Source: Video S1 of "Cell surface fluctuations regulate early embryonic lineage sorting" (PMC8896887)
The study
The authors ask what physical mechanisms determine where the cells of two early lineages, epiblast (EPI, founder of the fetus) and primitive endoderm (PrE, founder of the yolk sac), are positioned in the inner cell mass (ICM) of the mouse blastocyst.

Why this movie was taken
It is part of the basic description of a simplified system. An unperturbed ICM was isolated from an E3.75 mouse blastocyst by immunosurgery, which removes the trophectoderm, and cultured in an embryo immobilization chip. Genotype: mTmG+/- PdgfraH2B-GFP/+. Green is the PdgfraH2B-GFP reporter, in the nuclei of PrE-lineage cells; magenta is the mTmG membrane reporter (tdTomato), marking cell outlines. Cells without green nuclei are taken as EPI-lineage. Single panel, spinning disk confocal, 40x oil objective. Stacks of 17 z-planes were taken every 30 min; whether the frames show one plane or a projection is not stated. The printed clock runs from 0.0 to 18.0 h over 37 frames. No scale bar is given.

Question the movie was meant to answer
Where are the green-nucleus and non-green cells within the isolated ICM, and does their arrangement change over time in culture?

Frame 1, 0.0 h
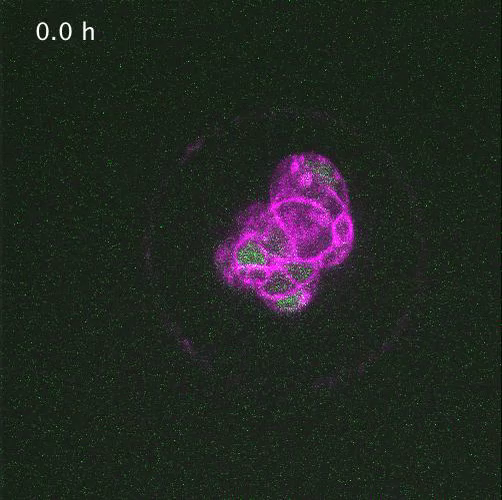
The inner cell mass (ICM) of a mouse blastocyst is sorting two lineages that start intermingled. EPI precursors will found the fetus, and PrE precursors become an epithelium at the fluid-facing surface. In the intact embryo, FGF signalling biases cells toward PrE, which raise Pdgfra expression, and the trophectoderm covers one side of the ICM while the cavity bathes the other. Immunosurgery has removed that asymmetry, so the whole cluster now meets medium. The experiment asks whether the cells can still arrange themselves using properties of their own, such as surface tension, adhesion, protrusion or polarity.

At the start, the cluster is loosely organised: membrane tdTomato outlines a lobed, uncompacted aggregate with cells of very different apparent size. PdgfraH2B-GFP nuclei gather mainly in the lower lobe, some at the surface and some deeper, with a weak signal in the upper lobe. No continuous PrE layer encloses GFP-negative cells. The reporter varies from bright to barely above background, which probably reflects uneven PrE commitment, although depth also dims nuclei and H2B-GFP is long-lived. The large GFP-negative compartment may be one big cell or a fluid-filled space; its hazy membrane signal does not decide. The lobes may partly reflect recent isolation, with contacts still re-forming.

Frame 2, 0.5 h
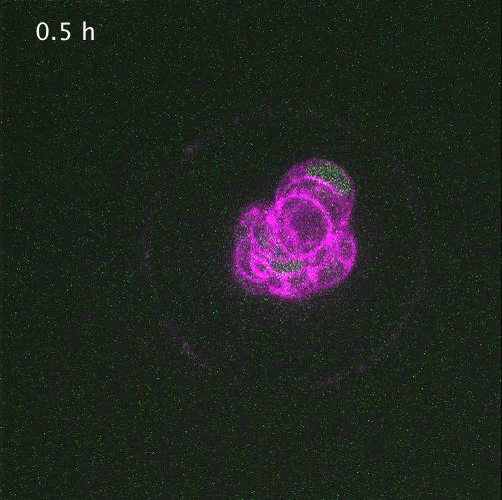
The inner cell mass is drawing together, probably as cells rebuild E-cadherin contacts lost or strained during isolation and as cortical tension shortens the exposed surface. The ragged lower lobe now has a smoother, rounder outline, with its side and bottom bulges pulled in, although a cleft still separates it from the upper lobe. This compaction comes before any clear lineage sorting.

The large GFP-negative compartment now appears nearly circular and smaller. A cell rounding up under cortical tension or a fluid-filled space under pressure would both fit, but so would a different section through it, because few cell outlines match those of half an hour ago. Its neighbours curve around it, and a broad PdgfraH2B-GFP nucleus in the upper lobe forms a crescent beneath the free surface, as expected of a cell stretched over a stiffer core.

The lower lobe's bright nuclei are mostly missing, leaving one flattened nucleus deep beside the compartment. Half an hour is short for H2B-GFP loss, so the cluster has more likely turned or shifted in focus. PrE-lineage cells still occupy both surface and interior.

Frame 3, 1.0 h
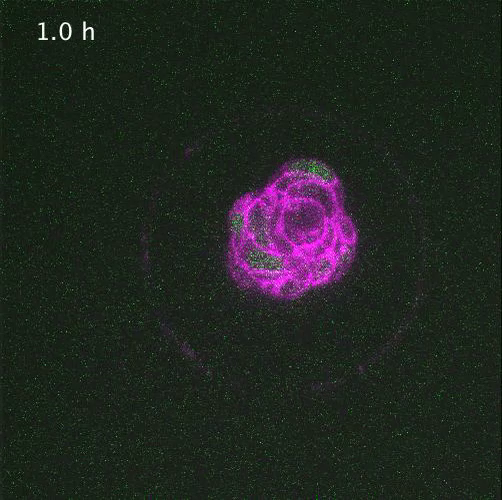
The ICM continues to compact, and its two lobes are merging into one mass. The upper lobe has sunk toward the rest and its cleft is much shallower, as expected when cells gain contact area and reduce the surface exposed to medium.

Neighbours now lie in nested, curved layers around the round GFP-negative compartment, which again looks smaller in this view. Inside it, a dark, off-centre region is bordered by patchy membrane signal, resembling a nucleus with surrounding vesicles. This favours a cell over a fluid space, though weakly. If so, neighbours spreading over a rounder cell would suggest that it has the higher cortical tension; a change of plane could exaggerate the effect.

PdgfraH2B-GFP nuclei are visible again: a flattened cap at the upper surface, one at the side, a broad one deeper below and faint ones opposite. Their reappearance supports the earlier turning or refocusing explanation. PrE-lineage cells remain at both surface and interior, so compaction is still ahead of sorting.

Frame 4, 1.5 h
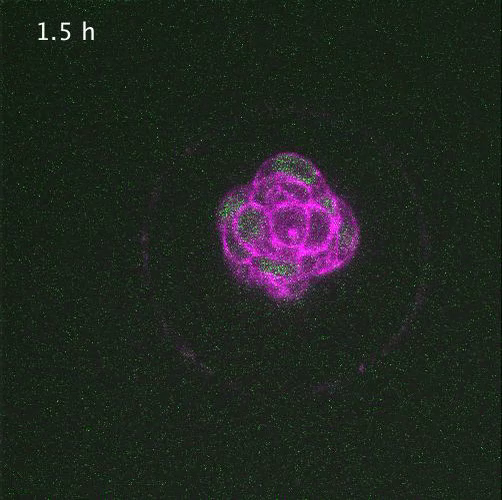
The ICM is beginning to show a core-and-shell arrangement, with most PdgfraH2B-GFP nuclei in outer cells around a largely GFP-negative middle. Reporter-positive nuclei lie in the domed upper cell and along both flanks, while a flattened one sits lower down beneath membrane-rich material. Sorting is incomplete: a rounded, weakly GFP-positive nucleus remains in an inner cell beside the core. Some of this pattern may come from a changed plane or rotation, since many outlines differ from half an hour ago, so migration of individual cells cannot be inferred.

The central compartment now meets its GFP-negative neighbour along a nearly straight border and contains a compact membrane-rich spot, probably vesicles. This supports a cell over a fluid space and weakens my suggestion that it has much higher tension, because a flat interface implies similar pressures on both sides. Outer cells bulge again, so compaction is less steady than I described; their exposed surfaces may be remodelling while inner contacts stay tight.

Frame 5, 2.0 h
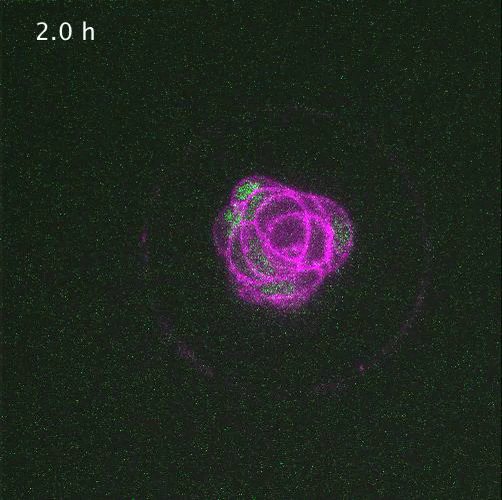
The ICM has compacted again, with cells wrapping around a GFP-negative core. The domed upper cell and the lower protrusion no longer stand out, and the outline is smoother, as expected if contacts enlarge at the expense of free surface. A GFP-negative cell now curves over the central round cell, and the border with its other GFP-negative neighbour bows outward. This partly revives the idea that the central cell is stiffer or under higher tension, so I gave too much weight to that briefly flat border.

Sorting remains incomplete. PdgfraH2B-GFP nuclei lie at one upper corner, on the opposite flank and near the base, but the upper surface between them lacks a clear one. Two elongated GFP-positive nuclei remain in the layer beneath outer cells; one may be the formerly round inner nucleus, now stretched around the core. The brighter, compact corner nuclei could be condensed or simply better focused, so they do not establish increased reporter expression.

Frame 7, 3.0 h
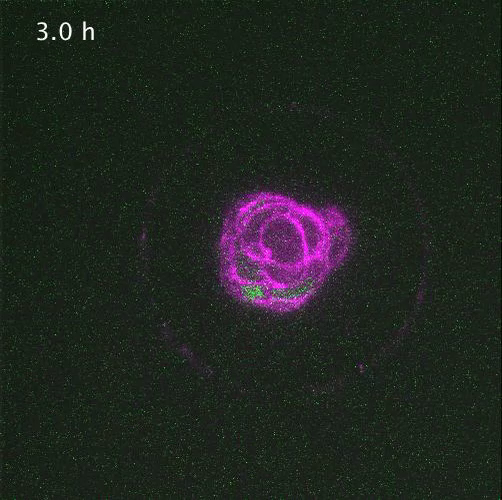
The ICM holds a compact, smooth-edged form while an outer PrE-lineage cell spreads over its GFP-negative core. It has not become rounder since 2.0 h: its section is slightly smaller but more elongated, so most of the rounding belongs to the earlier compaction. Near the base, a broad PdgfraH2B-GFP nucleus thins into a crescent following the cells beneath, as expected if its cell flattens to cover more of the surface. The notch that appears beside the base at 2.5 h is gone by 3.0 h, but one flank cell still protrudes, now with a small knob that could be a bleb.

Sorting is still incomplete: a weakly GFP-positive nucleus sits in a rounded cell just inside the brightest outer one. Bright nuclei have left the upper corner and one appears at the lower corner within half an hour, so turning or refocusing is likelier than reporter loss and gain.

The central cell's border with its neighbour flattens at 2.5 h and bows out again, so I read too much into its curvature as evidence of lasting tension differences.

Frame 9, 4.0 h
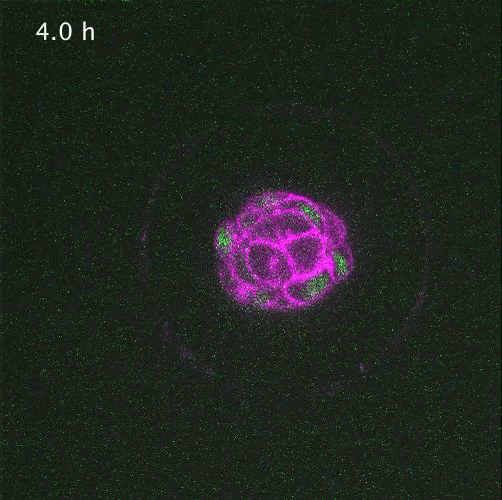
The ICM now shows its clearest core-and-shell arrangement so far: several GFP-negative cells, presumably EPI, form the middle, and PdgfraH2B-GFP nuclei lie around most of the periphery. Hardly any clear reporter signal remains deep in the section, where about a third of it lay in the first hour. At 3.5 h outer PrE-lineage cells bulge from opposite flanks; by 4.0 h the larger bulge is replaced by a lower profile with a narrower nucleus aligned with the surface. The cell may have spread onto its neighbours, but most outlines changed in the same half hour, so another cell may have come into view. The knob seen on that flank at 3.0 h has gone, which fits a bleb but does not prove one.

Core cells meet along fairly straight borders at a Y-shaped junction, suggesting broad adhesion and similar pressures. They replace the single round central cell, so my focus on that one cell's tension was too narrow. It may have divided, but no furrow is visible and a new plane explains the change more simply.

The shell is not continuous: some outer cells lack clear GFP, and a faint GFP-positive nucleus curves between the core and an outer cell.

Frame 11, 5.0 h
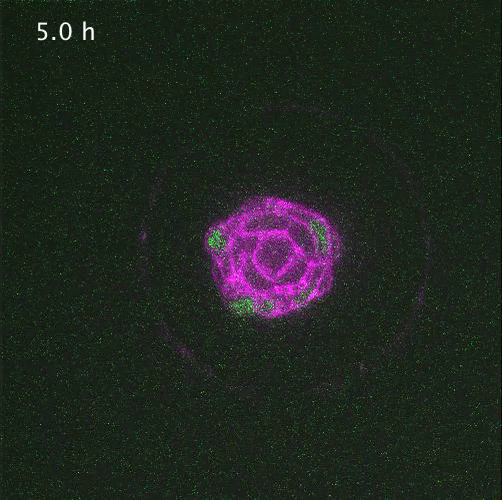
The ICM keeps its core-and-shell order while cells pack in nested layers around a GFP-negative centre. At 4.5 and 5.0 h, curved cells surround one polygonal cell whose flattened sides suggest close adhesion on all sides. Its return in place of the Y-junction trio weakens my suggestion that the central cell divided; a changed plane or turning is likelier.

PrE-lineage cells occupy the periphery but do not yet form a simple single-layered epithelium. At 4.5 h two GFP-positive nuclei lie one behind the other on one flank; by 5.0 h that region holds thin, stacked cell profiles and a fainter nucleus. Above it, a PdgfraH2B-GFP nucleus is a crescent along the surface in both frames, so its cell is already flat and keeps that shape, while outer cells at two other corners still bulge. The upper bulging cell's nucleus fades at 4.5 h and brightens again, too quickly to imply a real loss and recovery of H2B-GFP. Outer cells therefore differ in how far they have flattened; the frames do not show whether they compete for surface.

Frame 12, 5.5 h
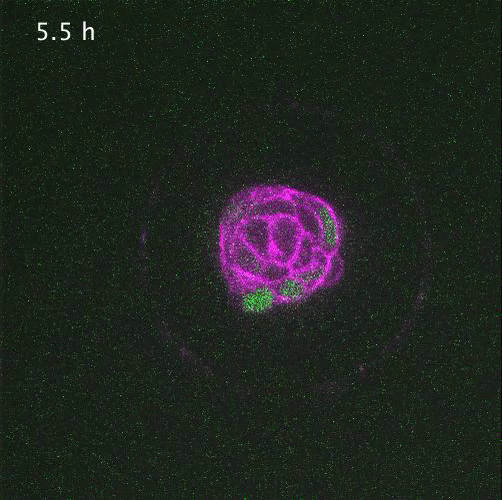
The ICM keeps its GFP-negative core, and its outer cells remain uneven in how flat they lie. One flank has become smooth where a PrE-lineage cell bulged at 5.0 h. Its bright nucleus is replaced by faint signal, so the cell may have flattened, or turned out of view; reporter loss is unlikely this fast. On the opposite flank, the PdgfraH2B-GFP nucleus stays a crescent pressed along the surface, about as long as before, so that cell holds its flat shape rather than spreading further. At the base, by contrast, a bright nucleus sits in a cell that still protrudes, so that cell has not yet spread.

Two core cells now share a straight border where one polygonal cell lay, consistent with strong adhesion and similar pressures. A division is possible, but the pair covers more area than that cell and no furrow was seen, so a shifted plane is likelier. A weakly GFP-positive nucleus beside the core shows that sorting remains incomplete.

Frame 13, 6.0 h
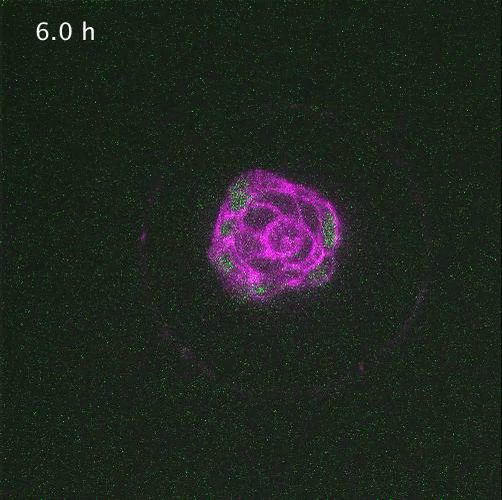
The ICM holds the separation of lineages it had reached by 4.0–5.0 h. Six PdgfraH2B-GFP nuclei of varying brightness lie in outer cells along both flanks and the base, while the core has no clear one. The weak nucleus beside the core at 5.5 h is no longer distinct. Its cell may have moved outward, but turning or a new plane could also hide it, so sorting is not necessarily complete. The upper surface still lacks a clear GFP-positive nucleus.

The flank that looked smooth and nearly GFP-free at 5.5 h now holds three nuclei and has an angular outline. This supports turning or refocusing there and weakens my suggestion that its bulging cell had flattened. The opposite crescent nucleus stays in place, so that PrE-lineage cell holds its flattened surface position.

One core cell now looks round, with neighbours curved around it. It could be rounding for mitosis, but its hazy interior membrane signal also fits a section near its edge.

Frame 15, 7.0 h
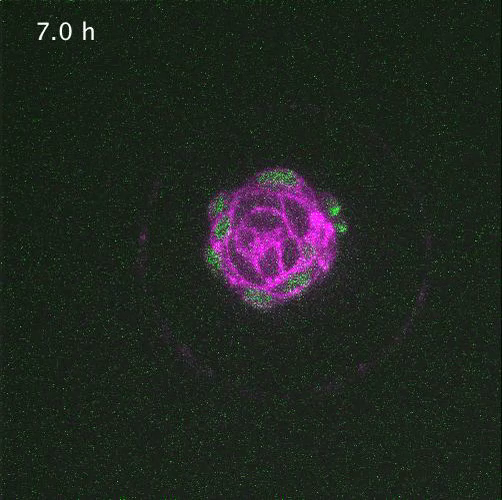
The ICM now has PrE-lineage cells on most of its surface around a multicellular GFP-negative core. A broad PdgfraH2B-GFP nucleus caps the upper surface, which lacked a clear one before, and others line one flank and the base. Several outer cells sit as separate low domes on a smoothly curved core boundary, so they hold surface positions without yet forming an evenly flattened epithelium. Turning could have brought the cap into view.

A weakly GFP-positive nucleus lies just inside the opposite flank at 6.5 h and again at 7.0 h, so its absence at 6.0 h did not mean sorting was complete. On that flank, the crescent nucleus persists at 6.5 h, but by 7.0 h two small, very bright GFP bodies protrude beside membrane-rich material. They are probably condensed chromatin, either separating in mitosis or fragmenting in a dying cell.

The round core cell is replaced by wedge-shaped profiles; division is possible, but no furrow is visible.

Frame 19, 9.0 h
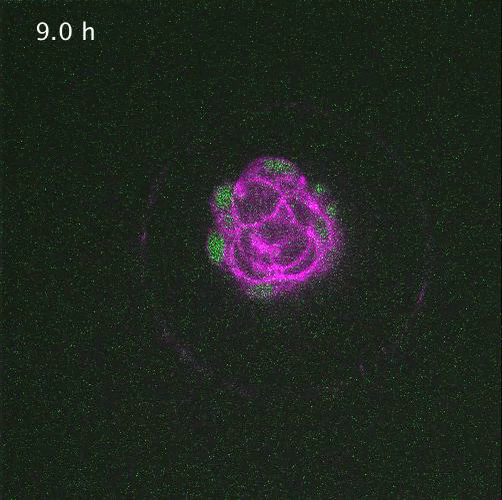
The ICM maintains its sorted arrangement: PrE-lineage cells keep to the surface while the GFP-negative core rearranges inside. The cap cell holds its position throughout these two hours, which makes stable residence likelier than a chance view. Yet its dome still protrudes, and the flank cells bulge separately with clefts between them, so surface position has not yet produced a smooth epithelium. A faint, elongated GFP-positive nucleus persists just inside the opposite flank, suggesting that a PrE-lineage cell is still covered by other cells or debris.

The small GFP bodies on that flank remain compact and dim without forming normal daughter nuclei. Mitosis would normally be over within this time, so fragmentation of a dying cell is now the better reading, with its remains left outside the cluster.

By 9.0 h a large GFP-negative cell beneath the cap has rounded from a more elongated profile at 8.5 h. It may be entering mitosis, but without a DNA signal a shifted plane remains possible.

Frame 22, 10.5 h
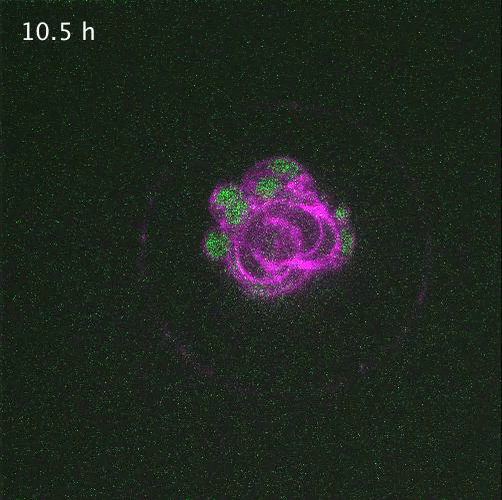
The ICM keeps its GFP-negative core, but PrE-lineage cells crowd one side of the surface instead of spreading into an even layer. At 9.5 h a second PdgfraH2B-GFP nucleus appears beneath the cap nucleus and remains there, so that lobe is more than one nucleus deep. Two flank nuclei come to lie side by side in one bulge, and the cell next to them protrudes with a rounder nucleus, leaving the outline rougher than at 6.0 h. These cells have not yet joined into the smooth surface of a mature epithelium.

On the opposite flank, the GFP-positive nucleus inside the edge at 9.0 and 9.5 h is still there at 10.0 h, thin and dim between two membranes, when a separate nucleus comes into view at the surface. The inner one has therefore not moved out to become the outer one; by 10.5 h only the surface nucleus is visible. The small GFP body beside them stays compact, as expected of apoptotic debris.

The large rounded GFP-negative cell gives way to the new GFP-positive nucleus within half an hour, too fast for reporter gain, so a shifted plane weakens my mitosis suggestion. By 10.5 h core neighbours again curve around one round cell.

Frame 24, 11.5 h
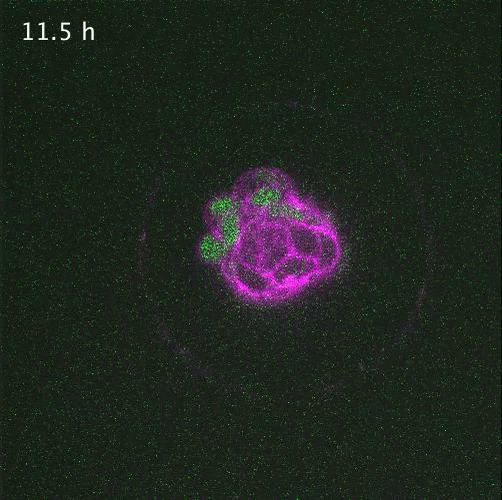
The GFP-negative core now appears as a compact group of five or six polygonal cells. Their fairly straight borders meet at three-way junctions, as expected of strongly adherent cells at similar pressures. The nested curves around one round cell give way to this mosaic progressively, with new borders near the base at 11.0 h. Real repacking or a drifting plane could both explain it, and no furrow shows division.

PrE-lineage cells remain outside this core but pile up on one side. The flank nucleus nearest the core lengthens along its boundary while two neighbours stay in separate bulges, so the inner cell is probably spreading beneath them. Under the cap, a dim elongated GFP-positive nucleus appears at 11.0 h and persists, making that region several nuclei deep as the cap's own signal fades.

On the opposite flank, the surface nucleus and apoptotic body vanish together by 11.5 h. This favours turning or refocusing over cell loss, so apparently uncovered core cells there may still have PrE cover in other planes.

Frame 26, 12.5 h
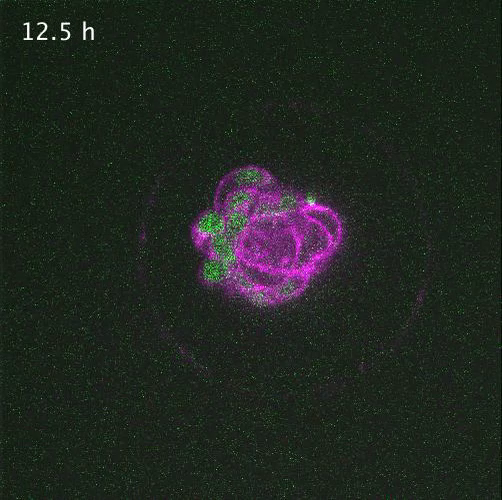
The ICM keeps its GFP-negative core enclosed while the cluster turns within the section, by about 24° in this hour, carrying most of its cells together. PrE-lineage cells now appear around more of the core, though very unevenly. Beside the core, nuclei form a chain along its boundary from beneath the cap down the crowded flank, while two bright, rounded nuclei stay in separate bulges outside them. This side therefore remains stratified. Weaker adhesion among outer cells could explain it, but E-cadherin is known to differ little between the two lineages before they segregate, and lowering it does not disturb their segregation (PMC6368326), so simple crowding is at least as likely.

At the base, PdgfraH2B-GFP nuclei become distinct by 12.5 h, one in a low dome. The cap nucleus strengthens again, and a small GFP body resembling the earlier apoptotic debris returns on the opposite flank. Such quick appearances fit cells tilting into view better than new reporter expression, although a slower gain across the lineage is not excluded. A thin crescent-shaped cell covers the core there without clear GFP, so its lineage is uncertain.

The polygonal core mosaic gives way to fewer, larger profiles in two steps, which weakens any reading of the mosaic as lasting repacking.

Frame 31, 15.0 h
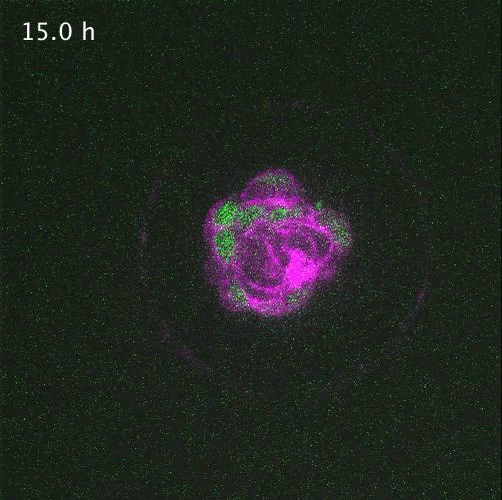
The ICM is approaching a PrE envelope around its GFP-negative core. At 13.0 h two bright nuclei lie side by side on the crowded flank: one was in an outer bulge and the other was next to it in the inner chain at 12.5 h, while the second bulge's nucleus has faded, probably out of the section. The pile therefore looks thinner partly because a cell has left view. By 14.5 h this pair continues into a row arching over the core beneath the cap, so inner cells have probably gained contact with the core and one another. With nuclei also at the base and opposite flank, PdgfraH2B-GFP surrounds most of the core at 15.0 h. The cap still protrudes outside this row, so stratification persists there.

On the opposite flank, a broad GFP-positive nucleus appears by 14.0 h outside the crescent-shaped cell and remains. That crescent cell was therefore not the outermost cover, as I had described it; it more likely belongs to the core.

Within the core, membrane tdTomato thickens into a wedge by 14.5 h and a dense mass by 15.0 h. The cluster turns by about 17° in that last half hour, yet its other outlines still match once the turn is allowed for, so a wholly new plane is unlikely. A shrinking, dying cell could concentrate membrane this way, but interfaces cut edge-on or face-on could also look bright.

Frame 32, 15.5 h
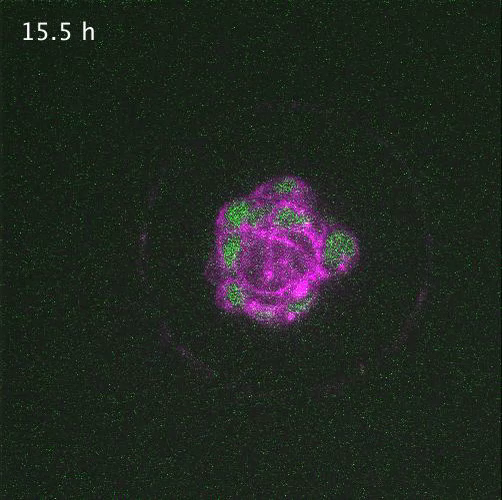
The ICM keeps its GFP-negative core inside a nearly complete ring of PrE-lineage cells, but those cells have not flattened into an even epithelium. PdgfraH2B-GFP nuclei sit around both flanks, the base and the top, with none clear in the core. The smooth, rounded boundary of the core could reflect tighter cohesion among its cells, since E-cadherin becomes stronger in EPI than in PrE once the lineages have segregated (PMC6368326). Tension or matrix along the interface would look the same here.

On the flank opposite the crowded side, the broad, dim nucleus is now large, bright and round in a cell protruding as a separate dome. The cell may have rounded up, losing contact with its neighbours, although better focus probably explains much of the brightening. A membrane-rich spot indents this nucleus and is probably a vesicle cluster. Beneath the cap, two GFP-positive nuclei still lie under another cell, so stratification persists there.

The dense membrane mass has shrunk to a small spot at the core's edge. A dying cell's remains could be compacting or being expelled, but such a rapid change makes a shifted plane at least as likely.

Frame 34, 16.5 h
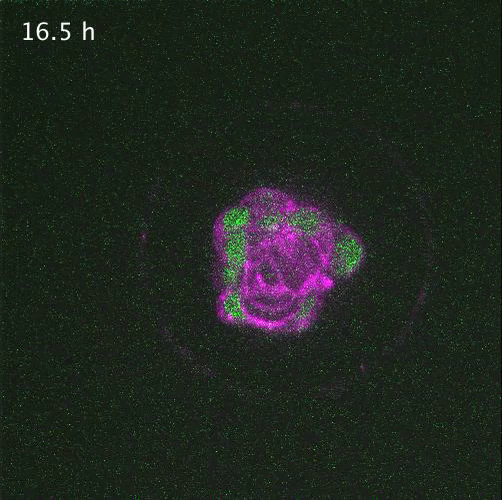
The PrE-lineage cells on the crowded flank are lining up into a more continuous layer against the core. Their PdgfraH2B-GFP nuclei, separated by clefts at 15.5 h, come closer by 16.0 h, where one lengthens along the core, and form a nearly straight column beneath a smoother outline at 16.5 h. These cells have probably gained contact with the core and one another, as expected of an assembling epithelium, though a shifted plane could add nuclei to the row.

The domed cell opposite now joins its neighbours over a broader base, so any rounding at 15.5 h was not lasting. The cap remains as a dome with almost no GFP, and a row of nuclei lies beneath it, so stratification persists.

At the base, a thick membrane crescent replaces the faint nucleus, and GFP-negative profiles reach close to it; thin PrE cover may lie out of plane. A small membrane ring within the core could be a vesicle, engulfed debris or a cell's tip. The membrane-rich spot persists at the cluster's edge, compatible with expelled debris but not proof of cell death.

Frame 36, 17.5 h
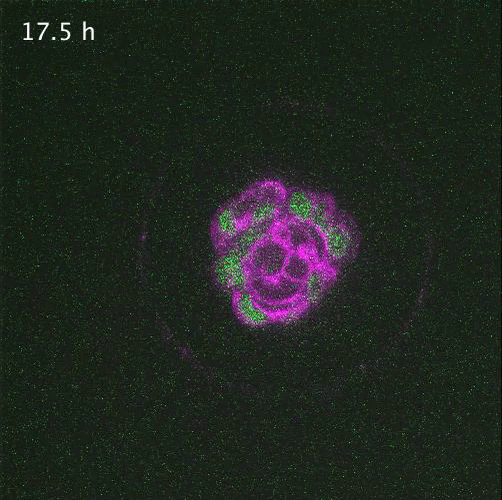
The PrE-lineage cells keep their enclosing position, but they are still adjusting as individuals. On the crowded flank, the column of PdgfraH2B-GFP nuclei splits by 17.0 h into bulges with clefts between them, so I was too quick to call it an assembling layer. By 17.5 h the cap and its neighbour share one broad lobe, with a dim, elongated nucleus beneath them along the core, so that region remains stratified.

Elsewhere the dome on the opposite flank sinks slightly toward the core. The nucleus at the lower corner keeps an elongated shape along the base, a little longer at 17.0 h but back near its earlier length by 17.5 h, so its cell hugs the core without clear further spreading. The cluster also turns by about 12–16° in the last half hour, which shifts every surface cell relative to the view.

Within the core, GFP-negative cells now appear as rounded and curved profiles with membrane-rich junctions, consistent with tight adhesion, though a sharper plane may reveal them. The small membrane ring is not in the same place at 17.0 h and is gone by 17.5 h, so it was probably a cell's tip or a transient vesicle.

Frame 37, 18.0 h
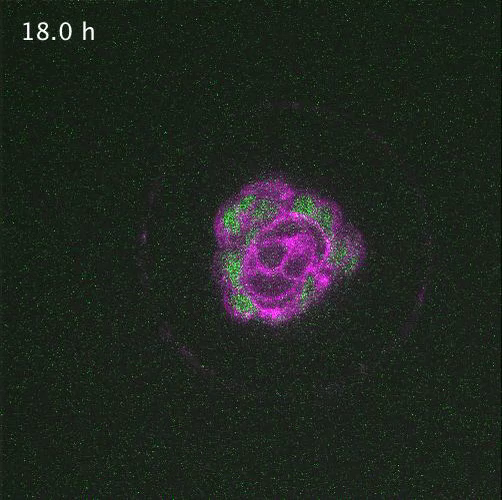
The ICM ends the recording sorted, with a GFP-negative, presumably EPI, core inside PrE-lineage cells. Membrane tdTomato now traces a smooth, nearly continuous oval around the core, and no clear PdgfraH2B-GFP nucleus lies within it. Cells probably minimise the interface between the lineages. The two rounded core cells persist from 17.5 h, so the plane has probably shifted little.

The shell is still not an even epithelium. One crowded-flank nucleus narrows along the core, consistent with its cell flattening, but the lobe beneath the cap keeps several nuclei at different depths. The opposite dome protrudes again, and the lower-corner nucleus is shorter and rounder, so neither cell is holding a flattened shape. The membrane-rich base still lacks a clear nucleus, leaving its cover uncertain.

Without trophectoderm, this ICM kept a core-and-shell order despite fluctuating cell shapes. Position has therefore settled before epithelial maturation, though this movie alone cannot separate tension, adhesion and polarity as causes.

